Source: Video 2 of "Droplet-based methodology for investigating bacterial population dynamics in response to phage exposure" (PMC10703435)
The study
The authors trap picolitre water-in-oil droplets in a microfluidic chip, load them with E. coli alone or mixed with a phage (T7, MS2 or Qβ), and follow the bacterial population by time-lapse fluorescence microscopy.

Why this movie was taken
It is one of two example droplets from the phage T7 experiment. The E. coli (by the text, K-12 MG1655 derivative TB204) constitutively express superfolder GFP from the chromosome; GFP signal is used as a proxy for population size. The phage is not labelled. Bacteria in LB medium were mixed with T7 at about one phage per cell before loading. Single panel, GFP fluorescence in greyscale, 40× objective, one focal plane about mid-way through the droplet, so some cells may be out of focus; cells can also form aggregates. Trap diameter 60 µm, droplet height 15 µm, 30°C. One image every 3 min; the printed clock runs from 14 to 218 min, apparently counted from phage addition. Yellow scale bar probably 10 µm (stated only for Movie S1).

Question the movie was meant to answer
How does the E. coli population in a single droplet change over time in the presence of phage T7?

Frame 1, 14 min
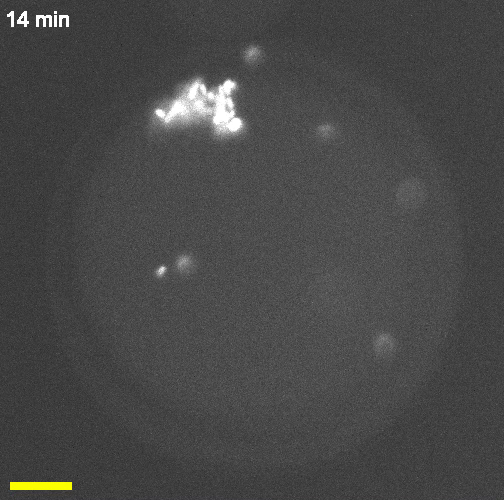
A small E. coli population is sealed in a picolitre drop of LB with phage T7, which cannot be seen, so host fluorescence has to report the infection. Each living cell makes superfolder GFP from its chromosome. Left alone, the cells would use the nutrients to grow and divide, and total signal would rise.

T7 is strictly lytic in ordinary hosts. From other work, it binds lipopolysaccharide, injects its DNA, makes its own RNA polymerase, shuts down host transcription and recycles the host chromosome into phage genomes. Holin and lysozyme then burst the cell, typically within tens of minutes, somewhat slower at 30°C than at 37°C. Because GFP is stable, an infected cell should stay bright until its envelope breaks and the protein spills into the droplet. At about one phage per cell, chance alone would leave roughly a third uninfected at first, so the experiment asks whether growth or successive rounds of lysis wins.

At 14 minutes, most visible bacteria sit in one bright aggregate near the droplet edge, with a few separate cells elsewhere, several blurred because they lie outside the focal plane. The intact, bright cells suggest little lysis so far, but infection may already be under way inside them.

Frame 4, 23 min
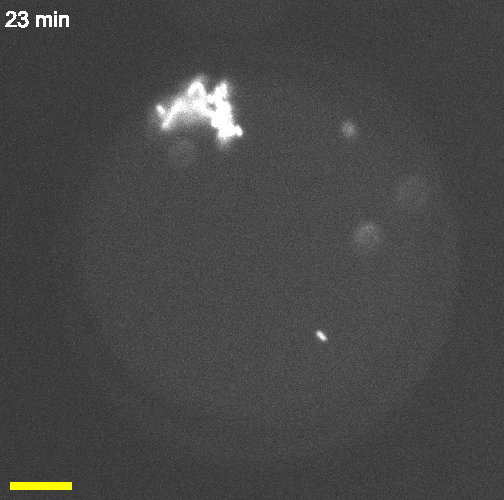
The population is still holding together, with no clear lysis by 23 minutes, as expected if infected cells are in T7's latent period, when phage genomes and capsids build up behind an intact envelope. The aggregate stays saturated with GFP and loses no recognisable piece; its measurable signal rises by at least a tenth. That gain could be new GFP in cells whose transcription T7 has not yet shut down, or cells turning into focus, because the inner arm also swings further into the droplet.

The free cells occupy new positions at almost every time point, while one blurred cell near the edge stays put, probably stuck to the oil interface. Over three minutes, Brownian motion alone could carry a bacterium many micrometres, so swimming is possible but not shown. Since these cells also drift in and out of focus, the changing number in view does not measure death.

One burst cell's GFP would be diluted tens of thousands-fold in this drop, so a single lysis should appear as a cell vanishing; only many bursts together could lift the medium's glow.

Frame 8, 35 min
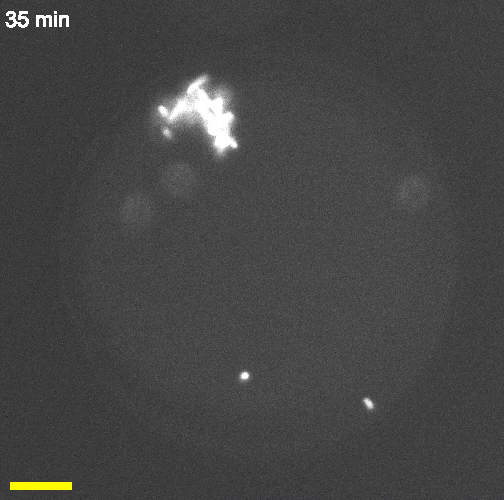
Host envelopes are still holding at 35 minutes, although the first T7 bursts could be due about now: from other work, the latent period at 30°C is probably around half an hour, varying with host growth. Six separate cells are in view, one more than at 23 minutes, so nothing suggests that the free population is being lost. At least some hosts are still gaining GFP: the cell stuck at the edge holds roughly a fifth more than at the start. T7 rapidly inhibits host RNA polymerase (PMC5569994), so this cell was probably not deep in infection, although GFP made earlier may still be maturing. The aggregate stays saturated and could hide the loss of one or two cells.

The aggregate is rearranging. A cell on its outer side comes to lie as a straight rod by 29 minutes, and between 32 and 35 minutes the inner arm shifts further into the droplet while its outer end blurs. That looks more like a loosely joined chain pivoting and tilting than clear elongation. The small cell now beside the opposite arm may be a free cell arriving or one coming loose.

One free cell looks compact and round, probably a rod seen end-on; rounding before lysis is possible but not shown.

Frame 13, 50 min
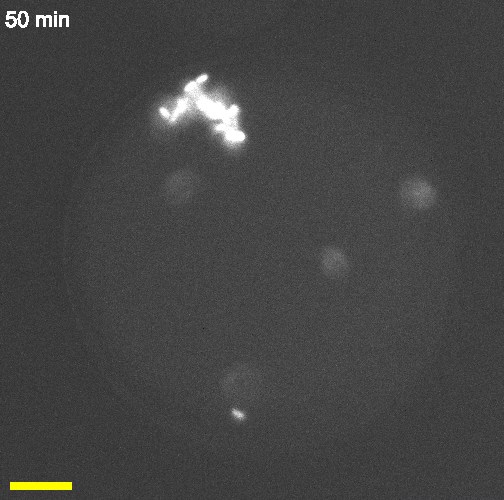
At least one bacterium is probably still completing division, while the clump stops gaining GFP. The straight rod on its outer side looks two-lobed at 44 minutes and is a pair of short, end-to-end rods by 50, as expected when a septum closes and daughters separate. From other work, T7's Gp0.4 sequesters the division protein FtsZ (PMC13423816), so this cell may have escaped early infection, unless its septum was already well advanced.

The clump's measurable GFP peaks at 44 minutes, then falls by several per cent at 47 as the inner arm abruptly becomes thinner and bent. A burst cell could remove GFP and a mechanical link this suddenly, but cells that swing so as to overlap would also hide signal, because the clump is saturated.

Free cells are not dying: six can be followed through 47 minutes and six are still present at 50. The spot at the edge doubles in brightness in one step, which shows that a mobile cell has settled beside the one already stuck there. The small cell beside the clump had left by 38 minutes, so its contact was at most brief.

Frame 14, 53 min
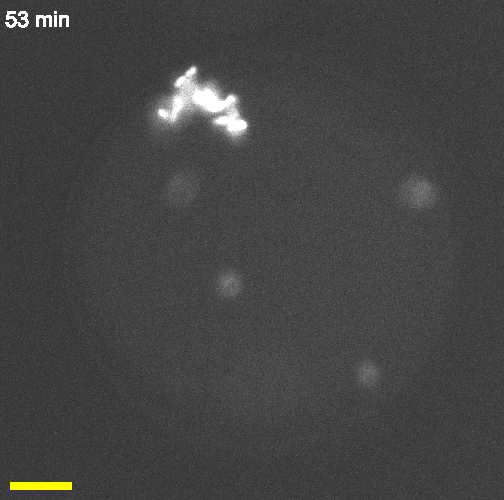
The clump shifts sharply in these three minutes, and lysis inside it remains possible but unproven. The cells joining the newly divided pair to the central mass were saturated with GFP at 50 minutes and are now only a dim haze, while the gap toward the opposite branch has opened. Yet the clump as a whole loses almost no measurable GFP, about one per cent. GFP freed from a burst cell should also diffuse away within seconds, so the lingering haze most likely comes from intact cells tilted out of focus.

The divided pair stays attached and moves outward, and its notch is now clearer, which supports completed division. Neither daughter has burst.

No free cell is lost. The spot at the edge still carries the signal of two cells, one cell stays fixed beside the clump, two mobile cells are distinct, and a sixth is a very broad, faint disc near the opposite side of the drop, far out of focus.

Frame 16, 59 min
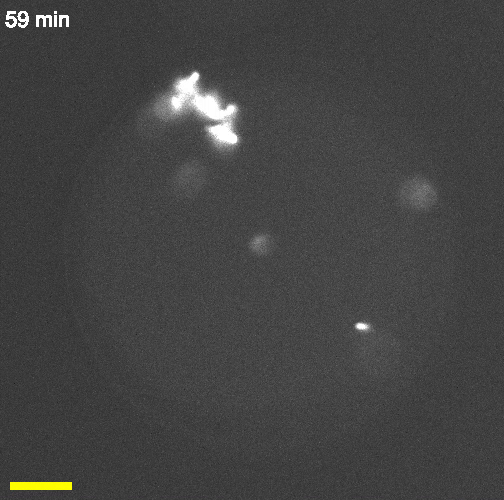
The host population still looks largely intact, although the clump's GFP is slowly falling. The dim bridge beside the divided pair is saturated with GFP again, and a burst cell could not regain its protein, so those cells had tilted out of focus. The neighbouring branch does the reverse: its sharp tip at 53 minutes is a broad haze at 56 and persists, displaced, at 59. Intact cells swinging out of focus fit this better than released GFP, which would disperse.

All six free cells are present at 56 and 59 minutes, counting the two at the edge. Mobile cells shift position and focus, and one appears as a normal-looking rod at 56. The single fixed cell beside the clump is as bright as before, so bleaching is not dimming the hosts noticeably. The clump nevertheless loses nearly a tenth of its measurable GFP in six minutes, which hints at a few hidden bursts, though overlapping saturated cells could also hide light.

Many cells may have been infected late, perhaps because clumping shields them, or remain uninfected.

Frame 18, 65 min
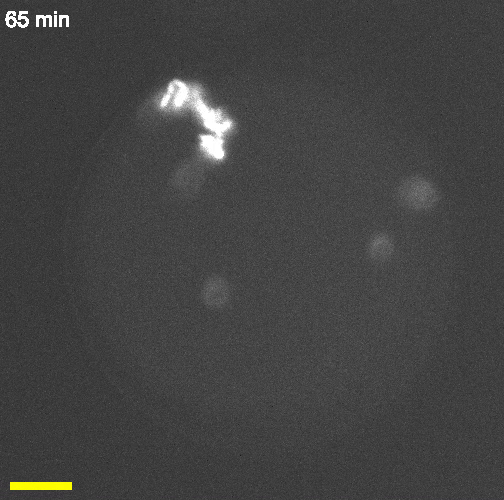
The host population still shows no provable lysis at 65 minutes, well past the expected first burst, but one free cell has gone missing and the clump carries less GFP than before. Its shape holds through 62 minutes, apart from a thinning middle and an inner lobe drawing closer. By 65 minutes the outer end has abruptly opened into slim, parallel rods, two of them joined by an arch. These are probably separate cells touching at their poles, though one bent cell is possible. Their smooth, bright outlines indicate intact envelopes.

The outer haze fades as these rods sharpen, while the protruding rod and its neighbours give way to blur, so this end probably rolled through the focal plane. The clump's summed signal hardly changes in these six minutes, which also favours turning; it remains about a sixth below its level at 44 minutes.

Six free cells are present at 62 minutes, counting the two at the edge, but five at 65. The missing cell was mobile. Even cells far out of focus have shown as broad discs, and none is seen now, so it has either burst or joined the clump.

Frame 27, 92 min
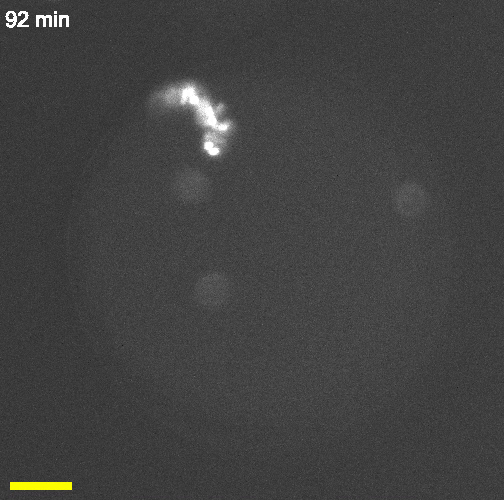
T7 lysis is now the best reading, with cells lost both inside and outside the clump. Until 83 minutes the clump mostly rearranges: its outer rods merge from view, then reappear by 77, while its measurable GFP drifts down by about a tenth. Between 83 and 92 the loss speeds up to about a fifth in nine minutes. The inner arm shrinks to two bright, compact cells joined to the rest by a dim bridge, and the middle thins. Because the surrounding haze does not broaden to match, cells have probably burst, while the hazy outer end may hold intact cells out of focus.

The free cells count this out singly. Five persist through 83 minutes; the one missing at 65 never returns. At 86 minutes the spot at the edge halves in brightness in one step, as one of its two cells goes, and only one other cell lies nearby. By 89 that neighbour has vanished too, leaving three.

Until they vanish, these cells hold nearly constant GFP, neither growing nor bleaching. That fits T7's shutdown of host transcription well before lysis, although growth arrest for another reason is possible.

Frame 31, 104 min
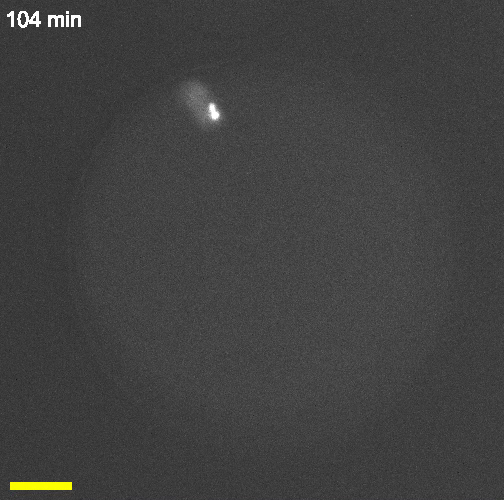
Lysis now sweeps through the population: nearly all the bacteria present at 92 minutes are gone by 104, with over four-fifths of the remaining cell-bound GFP. The inner arm disappears by 95 minutes, the outer end collapses to faint haze by 98, and a compact, round cell, bright through 101, is gone at 104. Defocus spreads GFP light without destroying it, so this loss means envelopes are breaking. The three stationary free cells support this: one vanishes by 98 and the other two by 101, at full brightness and without drifting first. The medium gives independent evidence: its glow, which had been fading, rises by roughly a tenth as the cells go, as expected when GFP spills into the droplet.

Such near-synchrony suggests a shared infection. Probably a few earlier bursts, perhaps including the free cell lost by 65 minutes, released roughly a hundred T7 each; in about 40 picolitres, those phages could reach every cell within minutes and start a common latent period. A slow first infection in poorly growing cells remains possible.

Clumped and free cells die together, so shielding by the clump looks unlikely. A bright pair of rods and some hazy, out-of-focus cells remain.

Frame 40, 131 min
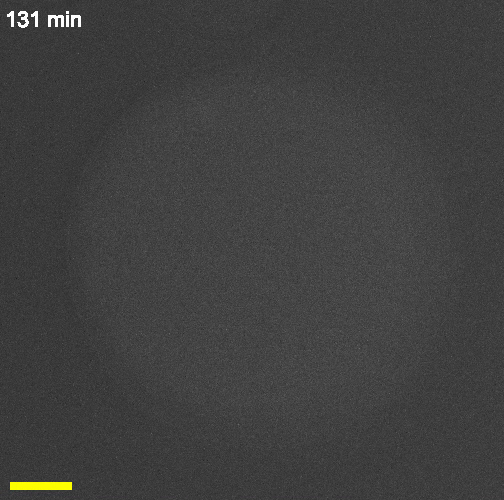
T7 has all but cleared the droplet: the last visible *E. coli* disappears abruptly between 125 and 128 minutes. By 110 minutes the hazy cells and the bright pair have given way to one compact body, completing the collapse as further lysis. Its summed GFP matches that of one intact free cell, so it is a whole short cell rather than a partly emptied one.

That survivor stays near its place through 119 minutes at about 1.5 micrometres long, without lengthening or dividing, so it is probably infected late or growing poorly rather than resistant. Receptor mutants are known but rare, and unlikely among so few cells. At 122 minutes it blurs and shifts, yet keeps essentially all its GFP, and at 125 it is slightly sharper again. This is a cell moving in and out of focus, not leaking. Within the next three minutes nearly all its signal is lost. A defocused cell would still show as a broad disc, so this end fits a sudden burst.

A faint patch with only about a twentieth of a cell's GFP remains near the same place, probably debris from the lysed cells rather than a living one.

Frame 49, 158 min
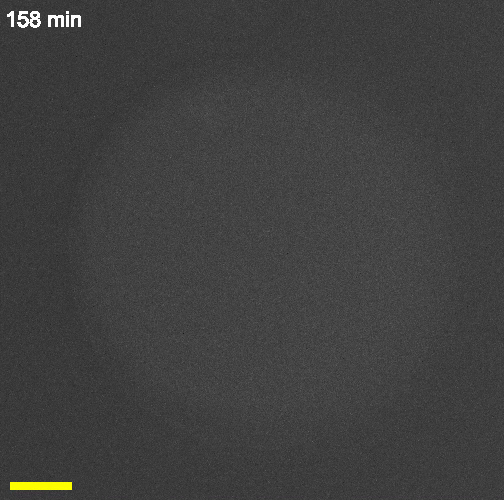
The host population stays collapsed: no recognisable GFP-bright *E. coli* reappears between 131 and 158 minutes, and there is no sign of regrowth. A faint patch persists near the droplet edge where the last cells were, hard to tell from noise at any one moment but steady over the interval. It holds only about a twentieth of one cell's GFP and does not brighten or spread, so it is probably debris left on the interface rather than a living cell. Since cells far out of focus earlier still showed as broad discs, an intact cell of normal brightness is unlikely to be hidden. Twenty-seven minutes may be less than one division for a stressed cell at 30°C, however, so a very dim, lagging survivor cannot be excluded.

Such a cell would face a hostile drop. If the lost cells, perhaps a few dozen, each released around a hundred T7, the drop now holds thousands of phages, enough at typical adsorption rates to find any susceptible cell within seconds. Without hosts, T7 cannot replicate further. The medium's weak, even glow fades only slightly; it is probably LB autofluorescence with some diluted GFP from the burst cells.

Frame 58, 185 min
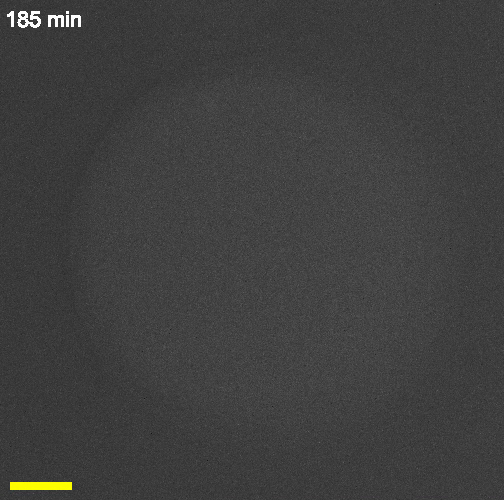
The *E. coli* population remains collapsed from 158 to 185 minutes, with no visible regrowth: no GFP-bright cell appears, and the faint remnant near the droplet edge stays at a small fraction of one cell's GFP without growing, as expected of debris. About an hour has passed since the last cell was clearly visible. A healthy survivor in LB at 30°C could have divided at least once in that time, and even out of focus its descendants should show as broad discs, so a growing cell is now less likely. A dormant cell too dim in GFP to see remains possible.

The drop's small size probably helps explain why clearance lasts. In other work, T7-resistant mutants, often with altered lipopolysaccharide, are rare enough that they usually emerge from cultures of millions of cells. A drop that began with perhaps a few dozen cells would almost never contain one, and with no dividing hosts, neither new mutants nor new phages can arise.

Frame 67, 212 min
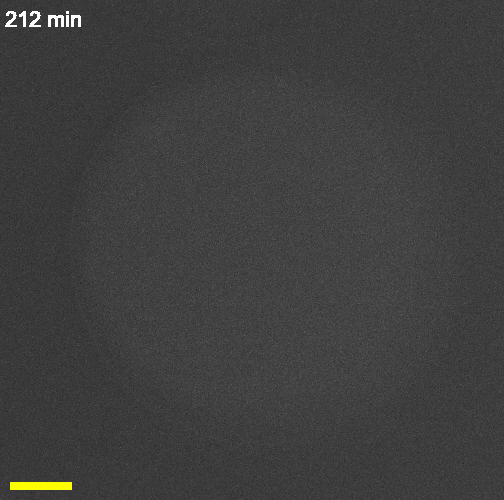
The *E. coli* population stays collapsed through 212 minutes: no GFP-bright cell appears. The faint remnant moves roughly ten micrometres along the droplet edge after about 188 minutes but gains no GFP, so it looks like loosely attached debris being carried rather than a cell growing. About 85 minutes have passed since the last visible cell dropped out, probably time for two divisions by a healthy survivor in LB at 30°C, so active regrowth is now unlikely. A dormant cell too dim in GFP to see cannot be ruled out.

The system has probably reached a standstill. Without hosts T7 cannot multiply, but in other work its particles stay infectious in broth far longer than this, so the drop should remain lethal to any susceptible cell that resumed growth. The sudden, lasting loss fits T7 lysis well, although the phage is never seen. The paper's example drop without phage shows the contrast: its bacteria keep multiplying through this whole period.

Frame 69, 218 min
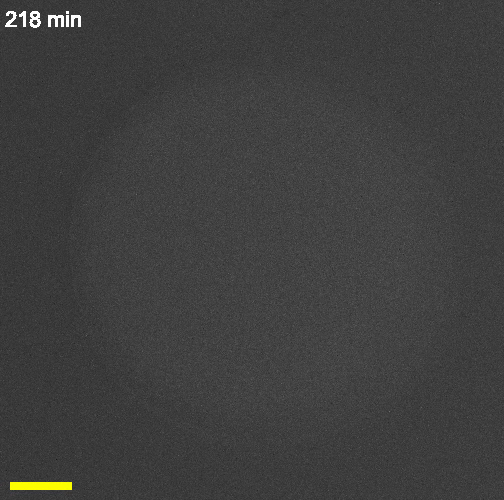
The *E. coli* population stays collapsed to the end of the recording: no GFP-bright cell appears at 215 or 218 minutes, and the faint remnant at the edge is no brighter than before. With about 90 minutes now passed since the last visible cell burst, active regrowth is unlikely, though a dormant, very dim cell could still go unseen.

In this drop, host GFP rose slightly until 44 minutes, fell by about a quarter by 83, then collapsed by 104; the last cell went by 128 and none recovered. That course fits modest early host activity, a few early bursts, then a shared round of T7 lysis that outpaced division. Why the collapse came later than one typical latent period remains unresolved: early bursts may have seeded it, or slow host growth may have delayed the first cycle. Bulk cultures of a related strain at 30°C have also lysed only about 50 minutes after T7 was added (PMC5569994).

The companion T7 drop collapses over nearly the same period, about 83 to 113 minutes, so the delay is not peculiar to this one, but two bright cells remain there at the end. The drop without phage instead gains about fivefold in GFP by 99 minutes.

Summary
A small *E. coli* population is sealed in LB with unlabelled phage T7. Chromosomal GFP marks intact cells because stable GFP stays inside until the envelope breaks, then dilutes into the droplet. From other work, T7 takes over host transcription, builds progeny inside the intact cell and bursts it.

Most cells sit in a bright clump that bends and tilts, with about six free cells around it. GFP rises modestly until 44 minutes, and one rod probably completes division at 44–50, but the population does not multiply. From 44 to 83 minutes the clump loses about a quarter of its measurable GFP, and one of six free cells goes missing between 62 and 65, probably the first, scattered bursts. Two more free cells vanish by 89. The main collapse follows: by 104 minutes most clumped cells and the last three free cells are gone, while the medium's glow rises slightly as GFP spills out. The last cell keeps its full GFP until 125 and is gone by 128. No bright cell returns by 218 minutes; only a faint remnant, probably debris, persists. A shared round of T7 lysis, perhaps seeded by the early bursts, explains this best.

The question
In this droplet the bacterial population persists without multiplying for over an hour, declines slowly, collapses mainly between 92 and 104 minutes, and shows no regrowth. The movie answers clearly for the overall course: the frames at 14 and 44 minutes show the standing population, 86–92 the start of the rapid decline, 95–104 the collapse, and 128–218 the lasting absence of intact bright cells. It answers only partly for cause and numbers. The phage is unseen, and the saturated, overlapping clump prevents exact counts there and makes its slow early decline uncertain. The companion drop without phage gains about fivefold in GFP by 99 minutes, and the second T7 drop collapses at nearly the same time but keeps two bright cells, so phage exposure fits as the cause and complete clearance is not universal. A dormant or very dim survivor could be missed.

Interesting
First, collapse comes about an hour after a typical first burst was due. Scattered early losses from about 45–65 minutes, then the main wave some 30–40 minutes later, would fit a second round of infection, and free cells stop gaining GFP before they burst, as host shutdown predicts. Slow infection in poorly growing hosts remains possible. I am confident of the delay, not the cause. Labelled phage DNA or a T7-promoter reporter would date each infection.

Second, clumped and free cells disappear in the same window, so clumping gave no obvious lasting protection here. Confidence is moderate, with only three free cells left at the peak of lysis. Three-dimensional imaging of many droplets could compare lysis times by position.

Third, one rod probably divided by 50 minutes despite T7, and one short, intact cell outlasted the main collapse by about 20 minutes before vanishing abruptly. These may be cells infected late, though they cannot be linked as one lineage. Confidence is low. Single-cell tracking with an infection reporter, alongside T7 lacking the division inhibitor Gp0.4, would test this.

